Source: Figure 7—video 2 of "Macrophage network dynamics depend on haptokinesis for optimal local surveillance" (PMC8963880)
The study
The authors embed mouse bone marrow-derived macrophages in 3D matrigel, alone or with targets, and film them for about a day to ask how the shape and movement of single cells relate to the surveillance done by a whole macrophage population. Other experiments use drugs or integrin-pathway mutants.

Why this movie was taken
It gives close-up examples of individual wild-type, untreated macrophages in gel with aged mouse neutrophils, which had been kept overnight without serum and die over time. Neutrophils were labelled before mixing with pHrodo-Red (red), a pH-sensitive dye that is brighter in acid; macrophages are unstained and seen in phase contrast (grey). Incucyte S3, 20x objective, one image every 15 min. Three clips play, titled by cell (WT cell 1, 2, 3), covering 14, 28 and 18 h. A white arrow appears in the first clip. The first and last frames show no running clock or scale bar.

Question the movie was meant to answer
How do individual wild-type macrophages behave around dead neutrophils over many hours, and do the three examples differ?

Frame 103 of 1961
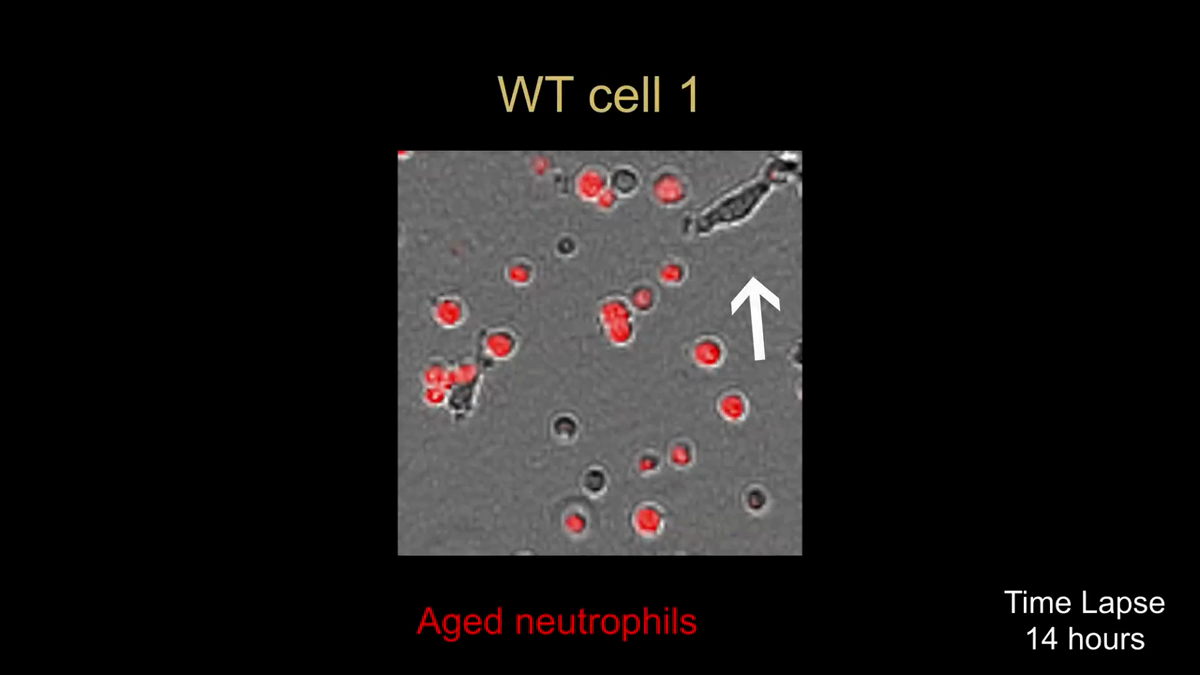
Bone marrow-derived macrophages share a matrigel, a laminin-rich basement-membrane gel, with aged neutrophils that are dying without serum. Dying neutrophils usually expose phosphatidylserine, which macrophages recognise directly or through bridging proteins. The macrophage then wraps the corpse in actin-driven membrane and digests it in an acidifying phagosome, a process called efferocytosis. Corpses cannot crawl, so in a gel the macrophage must migrate to them or reach them with protrusions. The experiment asks how single wild-type macrophages divide their time between searching, contact and uptake.

The arrowed macrophage is polarised and spindle-shaped, several neutrophil diameters long, with a narrow process at its leading or trailing end; one frame cannot say which. Its main body carries no obvious pHrodo signal, so it has probably eaten little so far, although a trace of signal lies at its far end, where it meets other cell material. A second, more compact macrophage already touches a cluster of neutrophils, but touching is not yet engulfment.

Most neutrophils are round, scattered and already pHrodo-positive while lying free in the gel, so signal alone does not prove uptake; a corpse must move with or inside a macrophage. The few round, dim cells could be weakly labelled neutrophils or rounded macrophages.

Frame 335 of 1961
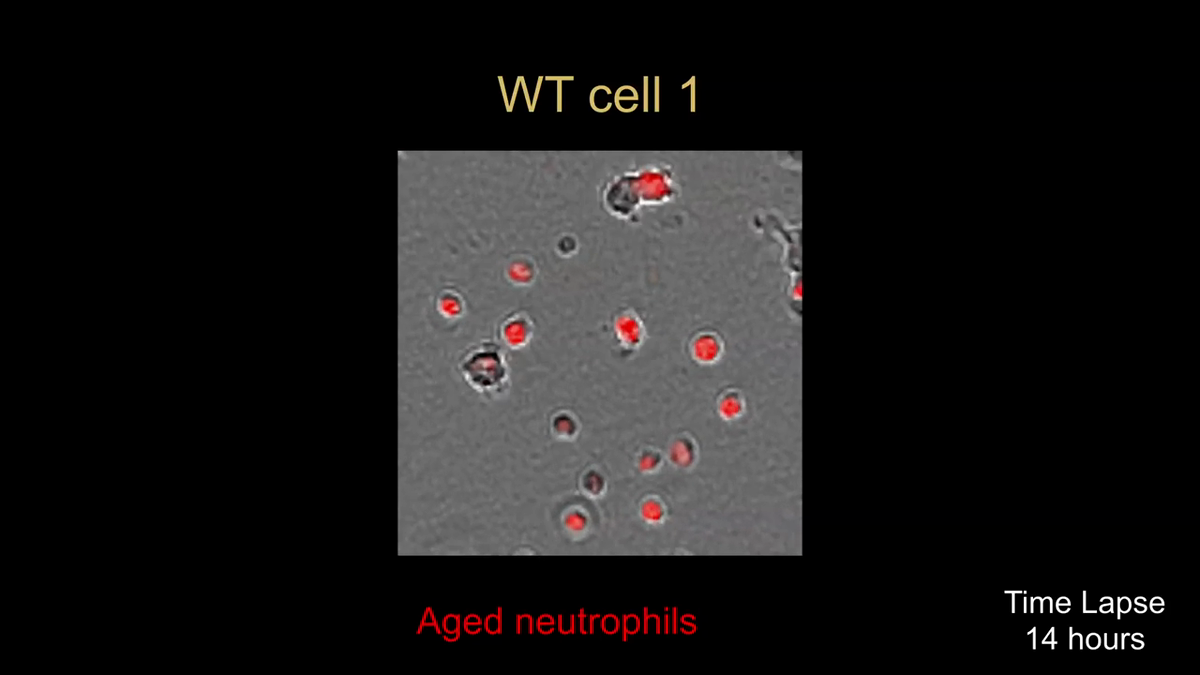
The arrowed macrophage has become a serial feeder, taking about five neutrophils in roughly four hours. It first extends a long, thin process past the nearest neutrophil and withdraws without it, then returns and encloses that corpse within the next half hour or so, so first contact need not trigger uptake. With this meal at one end, it stretches to the nearby cluster, where a nearly unlabelled round cell brightens as it is taken in, together with its small neighbour. Brightening on capture fits phagosome acidification and suggests that this dim cell was a weakly labelled neutrophil. Meanwhile the macrophage's other end takes a small neutrophil beside the central pair. The cell then compacts around the cluster's last bright corpse, and this cargo fades over about two hours as it elongates again. By now it is rounded against another corpse, whose full enclosure is unclear.

The second macrophage has gathered in the neutrophils it was touching, becoming round with bright signal inside. That signal falls to about a fifth over some two and a half hours while the cell persists. Because acid brightens pHrodo, fading does not mean poor acidification; digestion of the labelled protein is likely (PMC11024195), although moving out of focus could contribute. A third macrophage reaches a dim round cell at the edge, which then disappears.

Uncontacted neutrophils mostly stay put, which supports active capture by macrophages. Rounding probably reflects membrane and actin being redirected from migration to engulfment, then back again.

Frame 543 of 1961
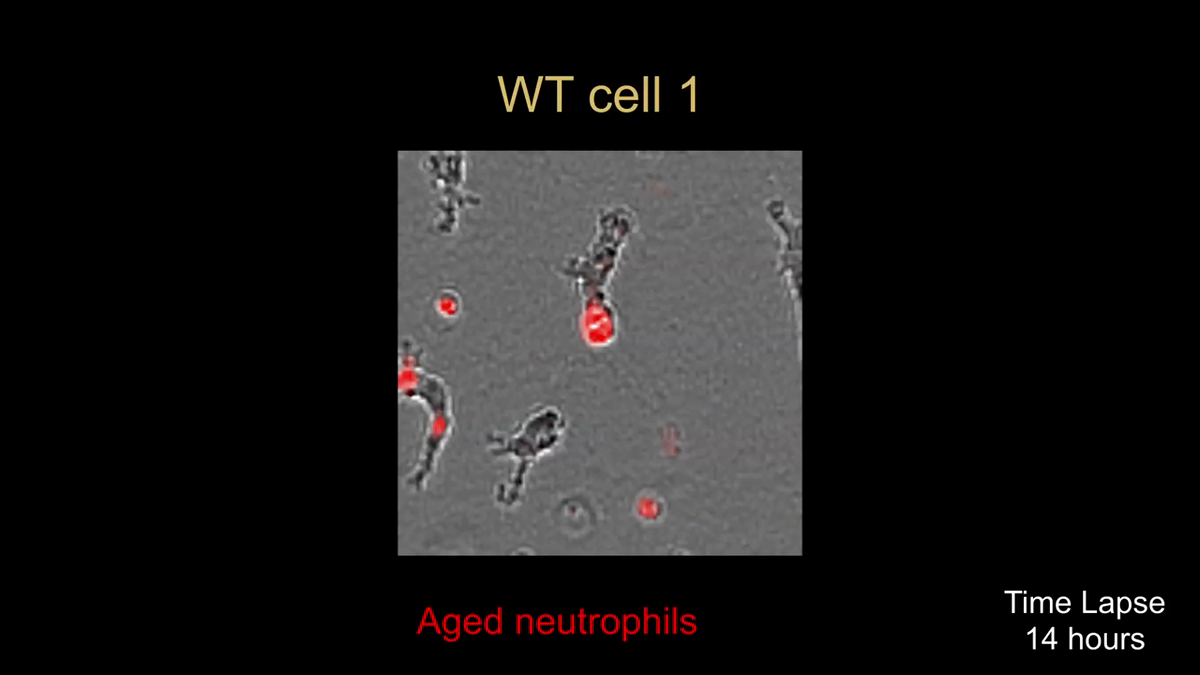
The macrophages have cleared most of the corpses in view through repeated rounds of reaching, capture and crawling. About a dozen neutrophils have fallen to two clearly bright, free ones. The arrowed macrophage stretches a thin process to the central pair, cups one member and draws it into its body, then retracts a side branch with another corpse at its tip. It lies against the pair's remaining member for more than an hour without taking it, and a neighbour arriving by a long process takes it instead, so contact does not guarantee uptake. The arrowed cell moves on to two small adjoining neutrophils, then bulges into wide, round compartments around two further corpses, probably spacious phagosomes or open cups. It ends with both packed into a swollen pole on a long body.

The second macrophage eats dim round cells. One brightens about threefold within half an hour of contact, fitting phagosome acidification, so it was a weakly labelled neutrophil whose full signal appeared only inside the macrophage. That signal fades again within about two hours while the cell keeps moving, fitting digestion, although focus could contribute. Faint stationary signal remains where some corpses lay, perhaps debris shed during feeding. Loaded cells still elongate, so eating does not end motility. The final unchanged stretch is a held last image, not a pause in behaviour.

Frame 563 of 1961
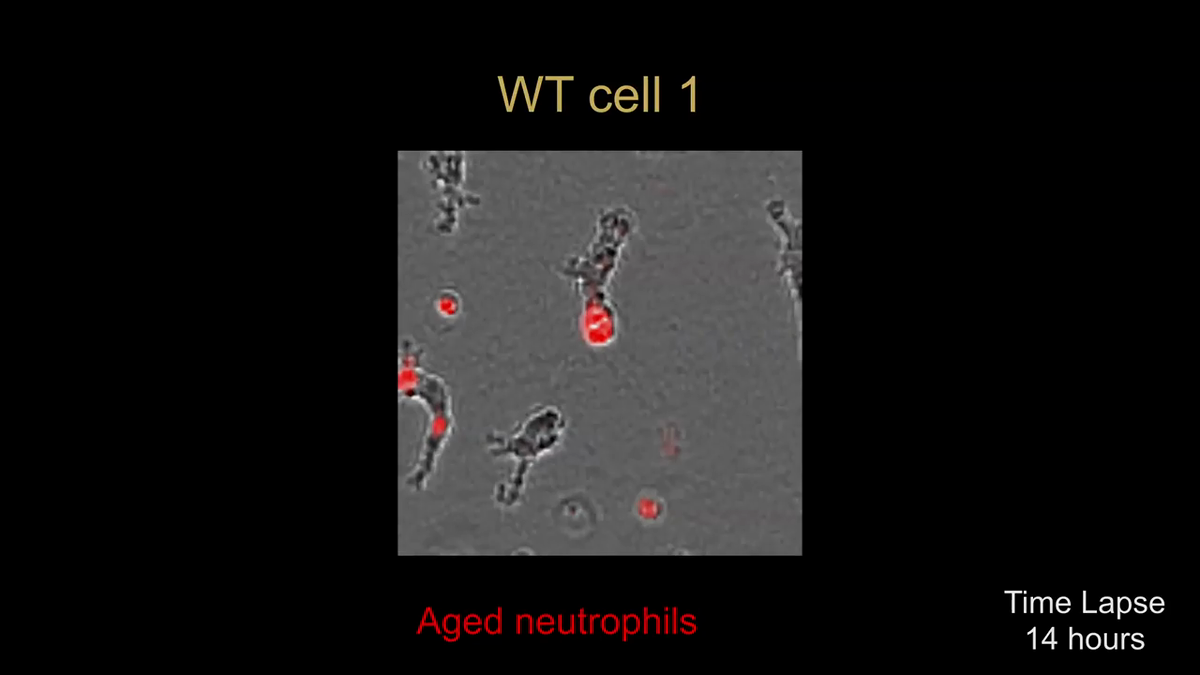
The macrophages and neutrophils do not visibly change: every process, cargo-filled compartment and free corpse keeps its shape and place. Living macrophages in this gel reshaped between time points earlier, so this supports the earlier reading that the clip's last image is being held. It says nothing about a pause in migration or digestion, and the slight loss of the faintest pHrodo signal comes with a general dimming of the picture rather than dye breakdown.

The held endpoint does show that the meal is shared unevenly. One macrophage carries a large, bright load at its swollen pole, the curved one at the edge holds separate pHrodo-positive bodies along its length, and others show little signal. Those dim cells may have eaten little or already digested their cargo; this image cannot separate the two. At least two bright neutrophils remain uneaten, so clearance is extensive but incomplete.

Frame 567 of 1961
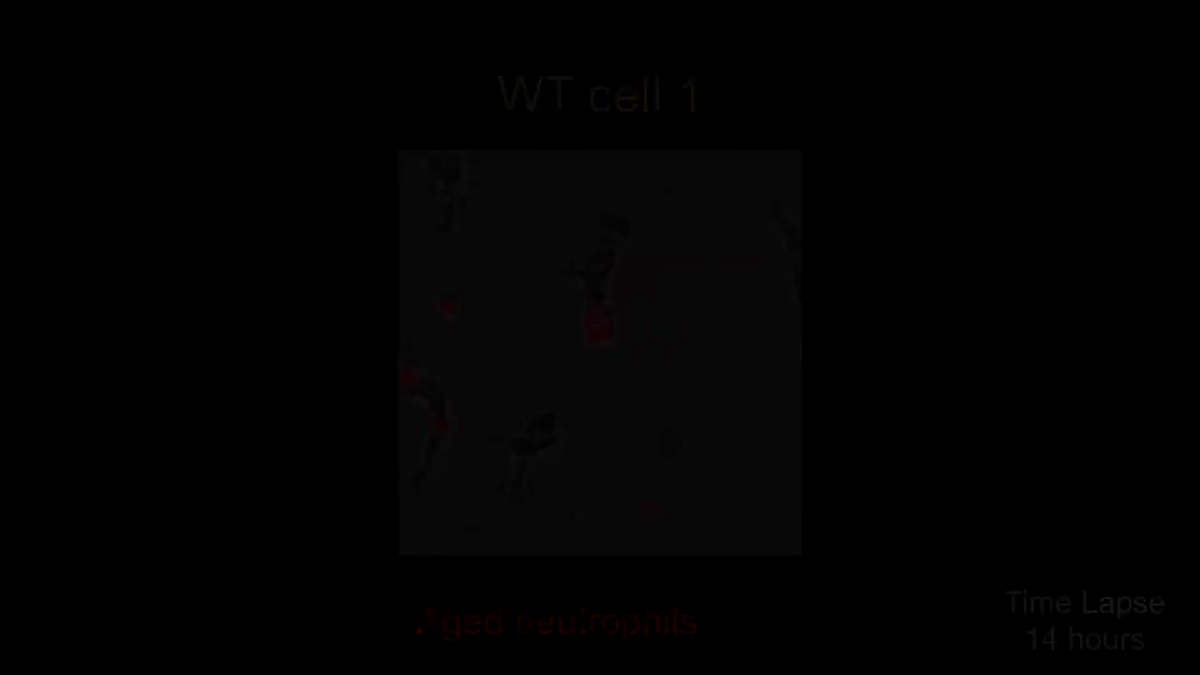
The macrophages and neutrophils do nothing new here: each macrophage keeps its outline, and the pHrodo-positive cargo and free corpses stay in place while the whole picture, lettering included, fades to black. The loss of pHrodo signal is therefore an editing fade, not digestion, dye loss or a rise in phagosome pH, and it ends the first 14-hour example.

This clip leaves a working picture of one wild-type neighbourhood. Macrophages reached, captured and moved on repeatedly, removing most corpses, but finished with unequal visible loads and at least two bright neutrophils still free. Whether those survivors were simply never contacted, or were touched and refused, cannot be told from this endpoint. The next two cells, followed for longer, can test whether this cycle of elongating, rounding on a meal and elongating again is typical of wild-type macrophages or particular to this group.

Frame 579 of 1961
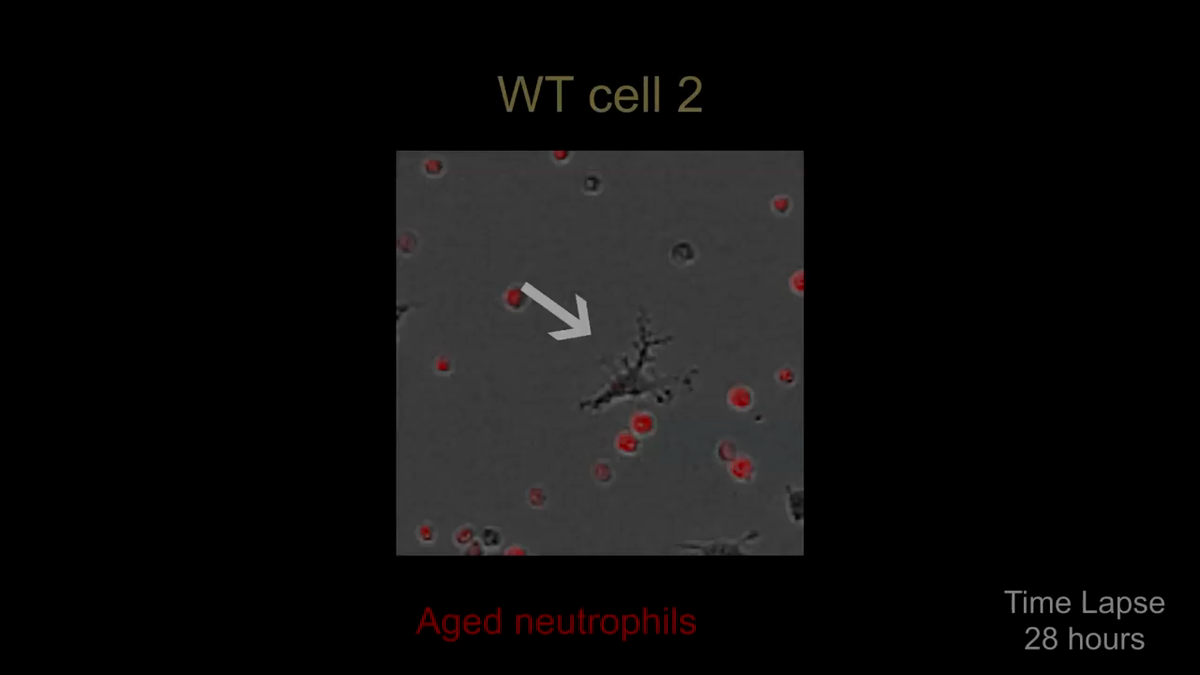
The second wild-type example opens on a macrophage searching with many protrusions rather than one axis. This is a new neighbourhood, so the difference from the first clip's cell is not a change of shape in that cell. The arrowed macrophage sends out at least three processes from a small body, one of them long and side-branched, whereas the first began as a spindle. Branching of this kind probably reflects several competing sites of actin growth, with Rac-driven protrusion not yet settled on one front, and lets a nearly stationary cell probe gel in several directions.

Its body holds only a trace of pHrodo signal, perhaps a small or partly digested earlier meal. Two bright neutrophils lie just beyond its body, with no clear sign of capture, and most others are scattered, round and free. Those two corpses give an early test: does proximity trigger uptake, or must a process touch them first? One image cannot show whether this cell is crawling or only sampling.

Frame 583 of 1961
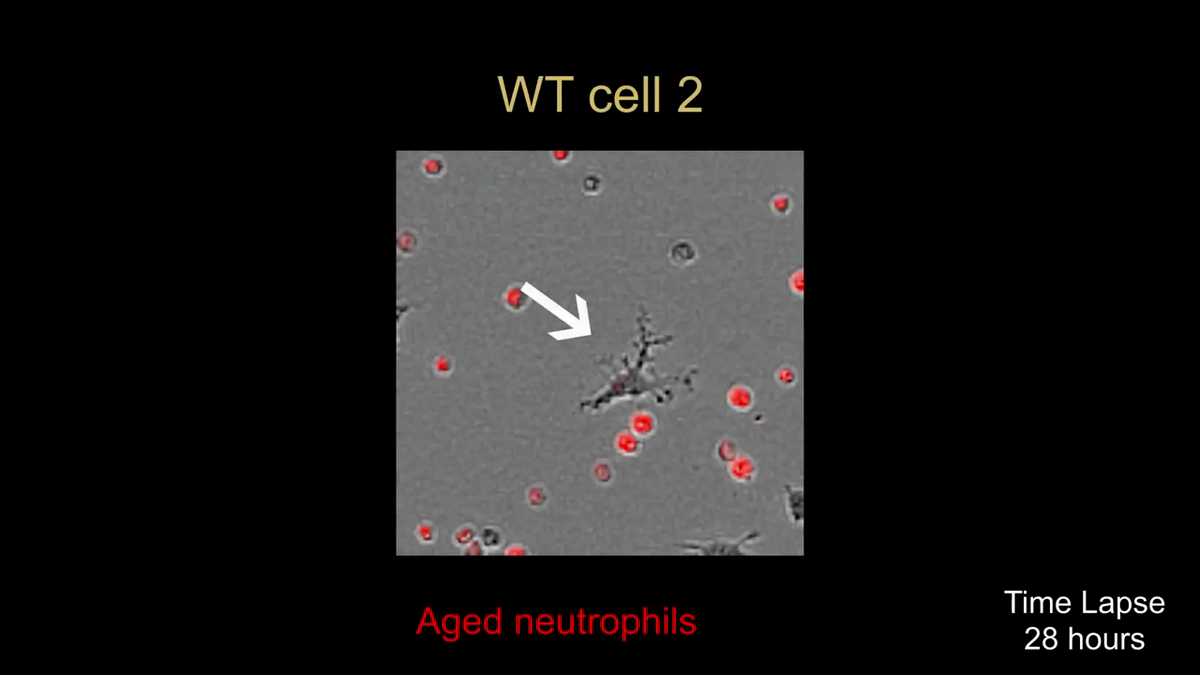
The macrophage and its neutrophil neighbours have not yet changed: every branch of the arrowed cell and every corpse keeps its shape and place while the picture fades in, so the rise in pHrodo signal is an editing effect, not phagosome acidification.

At full brightness the starting state is clearer. The trace of pHrodo signal sits inside the macrophage's body, fitting a small or largely digested earlier meal, though a neutrophil fragment lying above or below the cell would look the same. The two bright neutrophils beside it remain round and separate, with no membrane visibly cupping them, so capture has not begun. The longest branched process points away from this pair, which suggests that the cell's protrusions are not yet directed at its nearest targets. Whether it later senses them or meets them by chance is the thing to watch. A few round cells carry almost no pHrodo signal and could be weakly labelled neutrophils or rounded macrophages.

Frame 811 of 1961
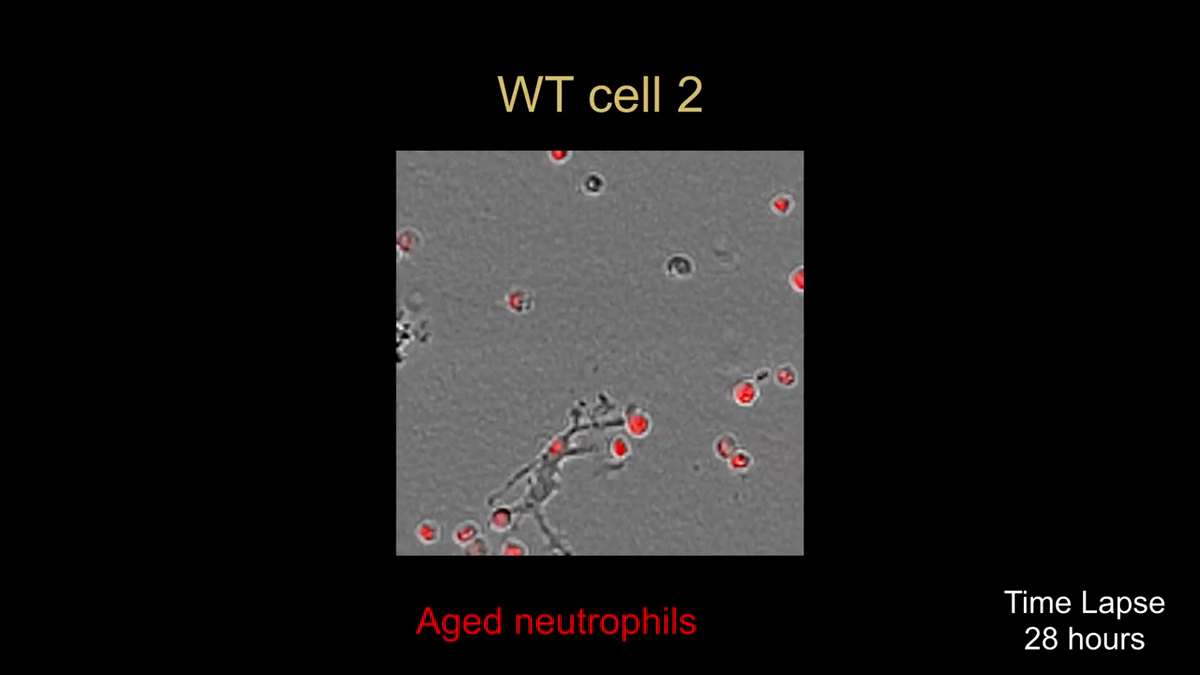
The arrowed macrophage searches on several fronts and captures corpses mainly by pulling them in along its processes, while passing over its nearest targets. It first becomes star-shaped and its body lies over the adjacent bright pair, yet the meal it takes is the dimmer neutrophil beyond them, which brightens at a process and joins the body. It then stretches along a new axis to touch another bright corpse, later touches a nearly unlabelled round cell with a long process, and leaves both. So neither proximity nor touch guarantees uptake; perhaps these corpses display too little "eat-me" signal, or the contacts are too brief or at another depth.

A second dim neutrophil brightens about threefold within 15 min of contact and is drawn to the body, fitting phagosome acidification, and its signal drops below view in under an hour. The cell next reaches a bright corpse where a neighbouring macrophage also arrives. That corpse travels along the arrowed cell's process, covering about four corpse diameters in 15 min, which shows who captured it and accounts for the bright cargo now in the elongated body. This meal did not require the rounding seen in the first clip.

The pair has separated, one member now held at a process tip, and another dim cell is brightening at the tip of a rear process, so capture is under way on opposite sides of one cell.

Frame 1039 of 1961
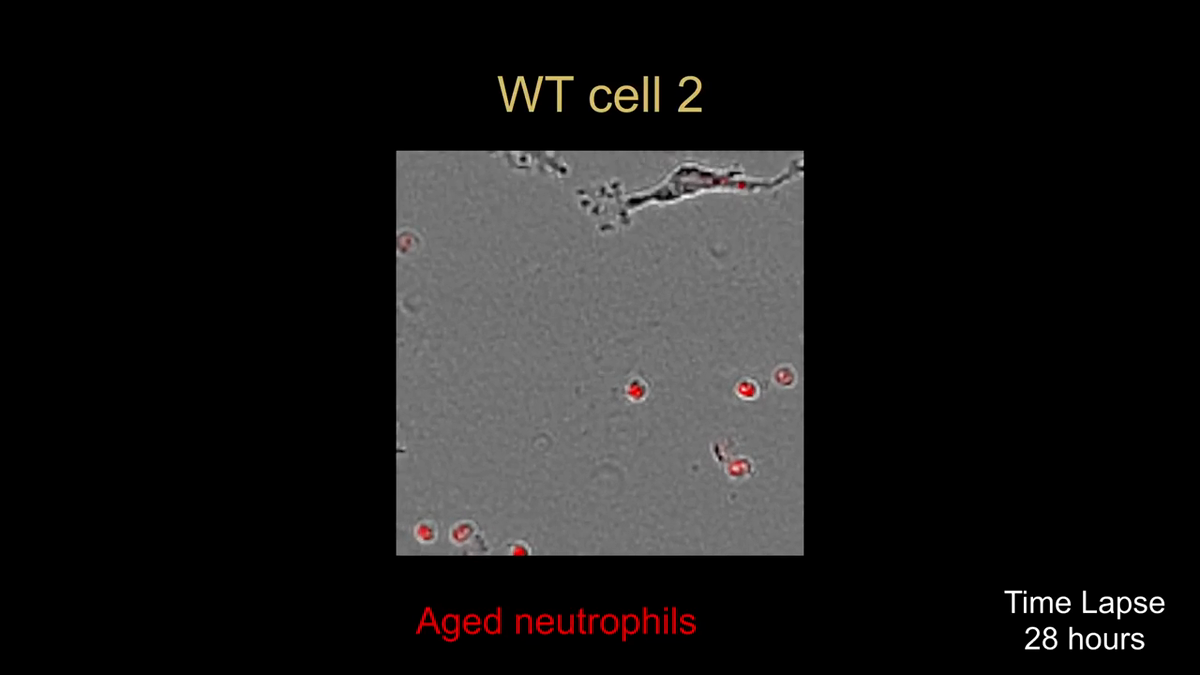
The macrophage now works as a roving feeder, taking about seven more corpses, most of them seized at a process tip and pulled to the body. The dim cell at its rear process and one member of the adjacent pair are drawn in first. The other pair member is dragged roughly one corpse diameter and then abandoned, so contact and even pulling do not ensure uptake. The macrophage next casts a thin process several corpse diameters long onto a nearly unlabelled round cell, which is pulled back and disappears, so it was probably a weakly labelled neutrophil.

A branched fan then leads from a rounded rear. One process tip seizes a bright corpse at the edge and hauls it about three corpse diameters into the rear within 15 min, a speed that fits contractile retraction rather than crawling of the whole cell. Another branch reaches a second nearly unlabelled cell, and pHrodo signal appears in that branch as the cell vanishes. A dim neutrophil then brightens about threefold at a process tip and is drawn inward, fitting phagosome acidification, and a last corpse is pulled in as the cell re-elongates. Its cargo ends as small pHrodo-positive spots, fitting phagosome shrinkage or fragmentation during digestion. Although it partly leaves the view, the cell can probably be followed throughout.

Untouched corpses mostly persist, but some shrink and one collapses to a crescent without a visible macrophage, so not every loss of signal means uptake.

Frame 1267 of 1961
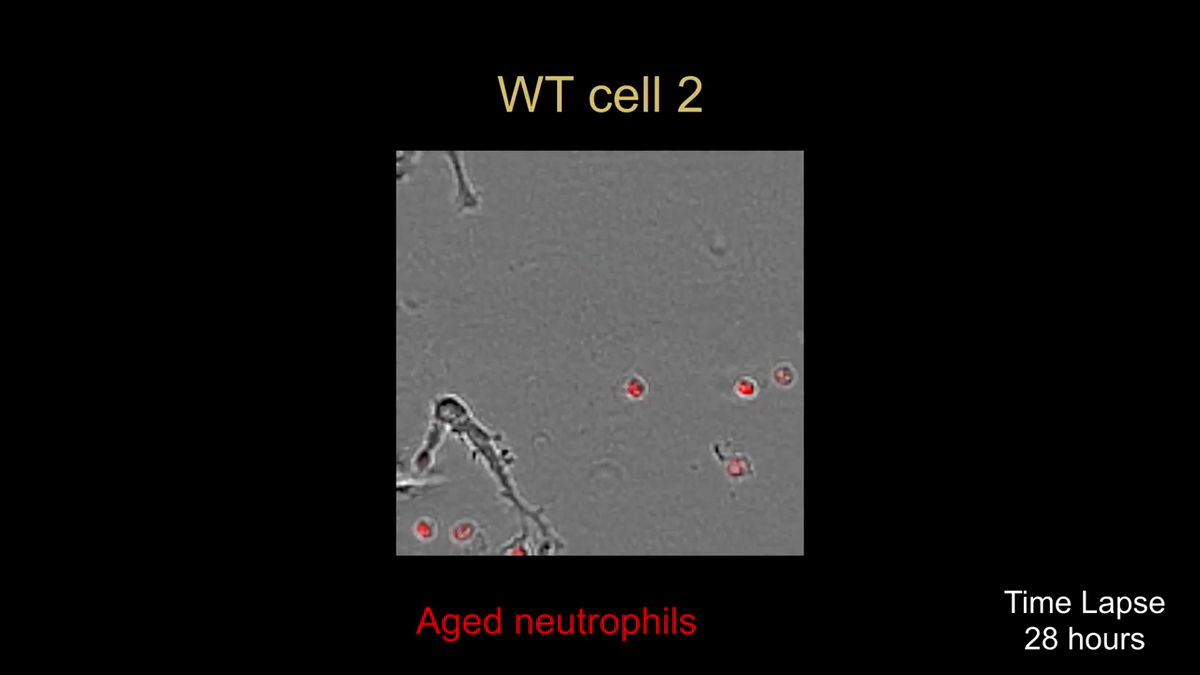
The macrophage keeps migrating between meals by growing several branches and committing its body to only some of them. A rounded rear first trails a fan of processes. The branch pointing toward the bright central neutrophil is withdrawn, and the body moves the other way, so that corpse is left uneaten again. A thin process then reaches the dim neutrophil at the edge, and brighter pHrodo signal travels along it toward the body, good evidence of capture by retraction and of acidification on the way. The cell next stretches along one axis, and its process reaching out of view brings in a second pHrodo-positive streak, probably another meal, which settles into the swollen middle. The signal drops below view over roughly the next hour as the cell rounds and branches, fitting digestion or dye dispersal, although focus could contribute.

It then opens into a V, and one long arm now forks beside a bright neutrophil near the edge, but capture is not shown. Rounding here also accompanies turning, so it is not specific to engulfment, as I suggested for the first clip. Although the small cargo spots seen earlier are gone, the cell moves only short distances between successive images, so this is probably still the same macrophage.

